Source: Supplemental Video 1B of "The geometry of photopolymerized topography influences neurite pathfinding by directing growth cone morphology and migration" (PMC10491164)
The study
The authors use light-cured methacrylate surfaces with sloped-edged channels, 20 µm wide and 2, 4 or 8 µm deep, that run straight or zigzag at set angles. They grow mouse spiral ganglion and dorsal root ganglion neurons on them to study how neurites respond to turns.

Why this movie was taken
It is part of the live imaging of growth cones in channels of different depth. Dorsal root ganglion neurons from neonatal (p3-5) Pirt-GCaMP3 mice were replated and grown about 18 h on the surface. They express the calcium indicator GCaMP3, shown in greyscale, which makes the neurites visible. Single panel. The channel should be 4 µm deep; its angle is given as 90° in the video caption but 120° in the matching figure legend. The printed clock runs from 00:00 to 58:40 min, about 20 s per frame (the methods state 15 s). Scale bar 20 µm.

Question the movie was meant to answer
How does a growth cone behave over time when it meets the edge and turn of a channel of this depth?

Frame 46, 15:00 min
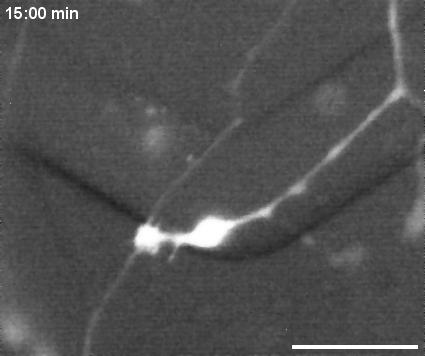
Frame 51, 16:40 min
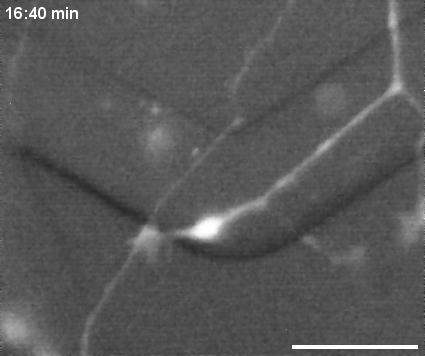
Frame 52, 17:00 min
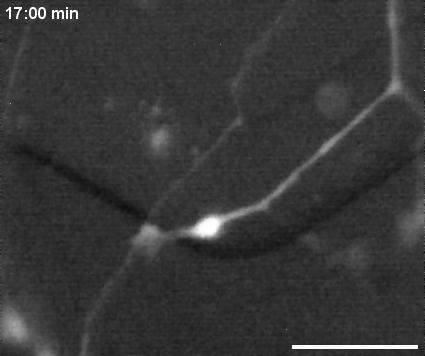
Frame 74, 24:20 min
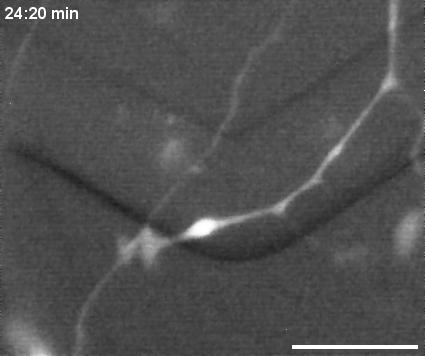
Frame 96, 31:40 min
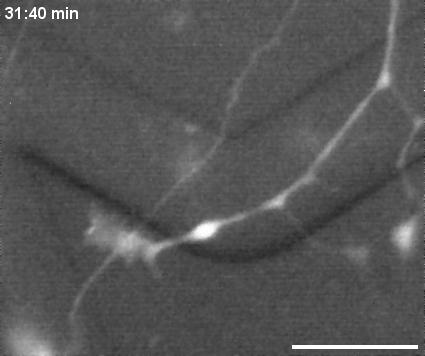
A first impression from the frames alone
The bulky core stays behind as a swelling, then drains into a front built far ahead of it. Seen: the core stays nearly fixed at the corner for about half an hour while a thin front lies about 9 µm ahead and spreads. The core then shrinks to a spindle (35:00-38:40) and to ordinary shaft by 50:00, while the cone gains signal. Known: protrusion, engorgement and consolidation are the classical steps. Inference: the long distance and delay between margin and bulk suggest that the wall holds back bulky organelles or bundled microtubules while the thin actin-rich margin passes, so exit would have two checkpoints. Scoring a cone by its bright body would then give the wrong position and time of exit. GCaMP3 mixes amount with calcium, so mass transfer is not proven.

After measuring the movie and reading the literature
Growth cone crosses edge before its bulk
In one filmed crossing, a nerve growth cone put a thin new front over the edge of its channel while its bright body stayed inside, and over the next half hour the body faded to ordinary shaft as the front spread and brightened by more than twice what the body lost.

This rests on one crossing (1 of 1 here; 0 comparable in three other movies). The tests that would establish a cause (flat control, volume dye, organelle label, depth series) cannot be run on these files.

A sensory growth cone paused at the outer corner of a channel as a bright, compact body. From about 10:20-11:40 a faint patch appeared beyond the edge, on a thin neurite that crosses there. Over-brightened frames 44-47 show a bridge joining patch and body. The patch spread along the plateau, its margin going from about 9 to about 20 µm from the body, while the body stayed fixed to within 1-2 µm. The body then became ordinary shaft: its signal relative to upstream shaft fell from 3.9 to 1.2-1.5. The observation is real.

Its timing needs correction. Brightness is rescaled from frame to frame and the body is saturated until about frame 98. With ratios, an edge reference and a fit ignoring saturated pixels, the body is nearly level until about 18 min, then declines steadily, with a faster collapse at 35-39 min. About half its loss comes before 35 min, and half-loss (32.7 min) nearly coincides with half-gain in the front (31.7 min).

'Drains into' is too strong. The front gains 2.2-2.3 times what the body loses. Upstream supply, calcium or optics must add the rest, and GCaMP3 cannot separate these. Upstream shaft signal falls, so extra supply has no direct support. A brief rise in the neck at 35-37 min fits some transfer without proving it.

The simplest account is ordinary protrusion, filling and consolidation, a scheme I know but did not retrieve. A second faint foot across the same wall never filled and faded, so in this neurite crossing with a thin process was not the same as exit. Front appearance and half-loss of the body differ by about 21 min on the printed clock; with the 15 s interval of the Methods it would be a quarter less.

That the wall itself holds back organelles or microtubules is untested. A cone in an 8 µm channel elongates without splitting, and bright bodies elsewhere persist, but none of these exits.

The source paper prints swelling and front together in Figure 4D and, in the passages read, reports only exit. Its Supplemental Table 1 could not be read. The nearest opened independent paper, PMC5544698, describes bulk forward motion on flat ground. What remains is one timed example at an edge, useful for how exit is scored, and not evidence of a new mechanism.

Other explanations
1. The wall itself retains bulky organelles or microtubules (the reader's reading): about 15%. For: the core stays just inside the edge while the front travels. Against: gradual loss from about 18 min; one event; no label; no flat control; a paused cone on any surface could look the same.
2. Calcium or signal change alone, with little mass moved: about 10% as sole cause, about 50% as a contributor. For: GCaMP3; summed signal rises 1.8-fold; shaft signal falls. Against: the core narrows to shaft width and the front changes area and shape.
3. Foothold on the crossing neurite: the front first appears on a faint neurite running over the edge. Not excluded; about 35% as a contributor, and it would make this event less typical of a bare wall.
4. Display, focus or refraction artefact: under 5% for the main sequence, since a within-frame ratio changes about 90-fold. Refraction at the dark slope may exaggerate the thin neck (inference). Sudden changes at frames 42-47 are unreliable.
5. A separate cell's cone: under 5%; the bridge and final continuous shaft argue against it.

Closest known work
PMC10491164 (opened) and PMC10993768 (opened): the same event, scored as exit only.
PMC5544698 (opened, searched passages only): nearest opened independent paper. Chick sensory and Aplysia neurites; distal axon and central domain move forward in bulk. Same: the bulk of the cone advances during elongation. Differs: coordinated forward motion, whereas here the core stays put and fades. What is left as new is one timed example of margin and bulk separating at a sloped edge.
PMC9417336 (opened): cerebellar neurites cross 3 µm steps freely and do not cross 9 µm steps; threshold related to cone size. The passages read do not stage a crossing.
PMC3823856 (abstract only): central-domain microtubules move forward as a bundle; no wall.
PMC6275320 (opened): no match for engorgement, so not support.
The protrusion-engorgement-consolidation scheme (Goldberg and Burmeister 1986) is from memory; checks did not retrieve it, so it is a lead and not a tested match.

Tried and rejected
Absolute intensities: rejected because of frame-by-frame rescaling and a saturated core until about frame 98; replaced by ratios, edge-normalised sums and a censored fit. Frame 46 as the start: it is an over-bright frame, and the front is present by 32-36. Long hold then release: rejected, half the loss precedes 35 min. Complete transfer of core contents: not supported, gain exceeds loss 2.2-2.3 times. Repeat in other movies: 0 of 3 comparable. Core tracking after about frame 122 locks onto shaft kinks and was not used. The debris patch used as a brightness control in a check fell from 14k to under 1k after 21 min; it appears to leave its box, so that control failed and gives no bleaching estimate.

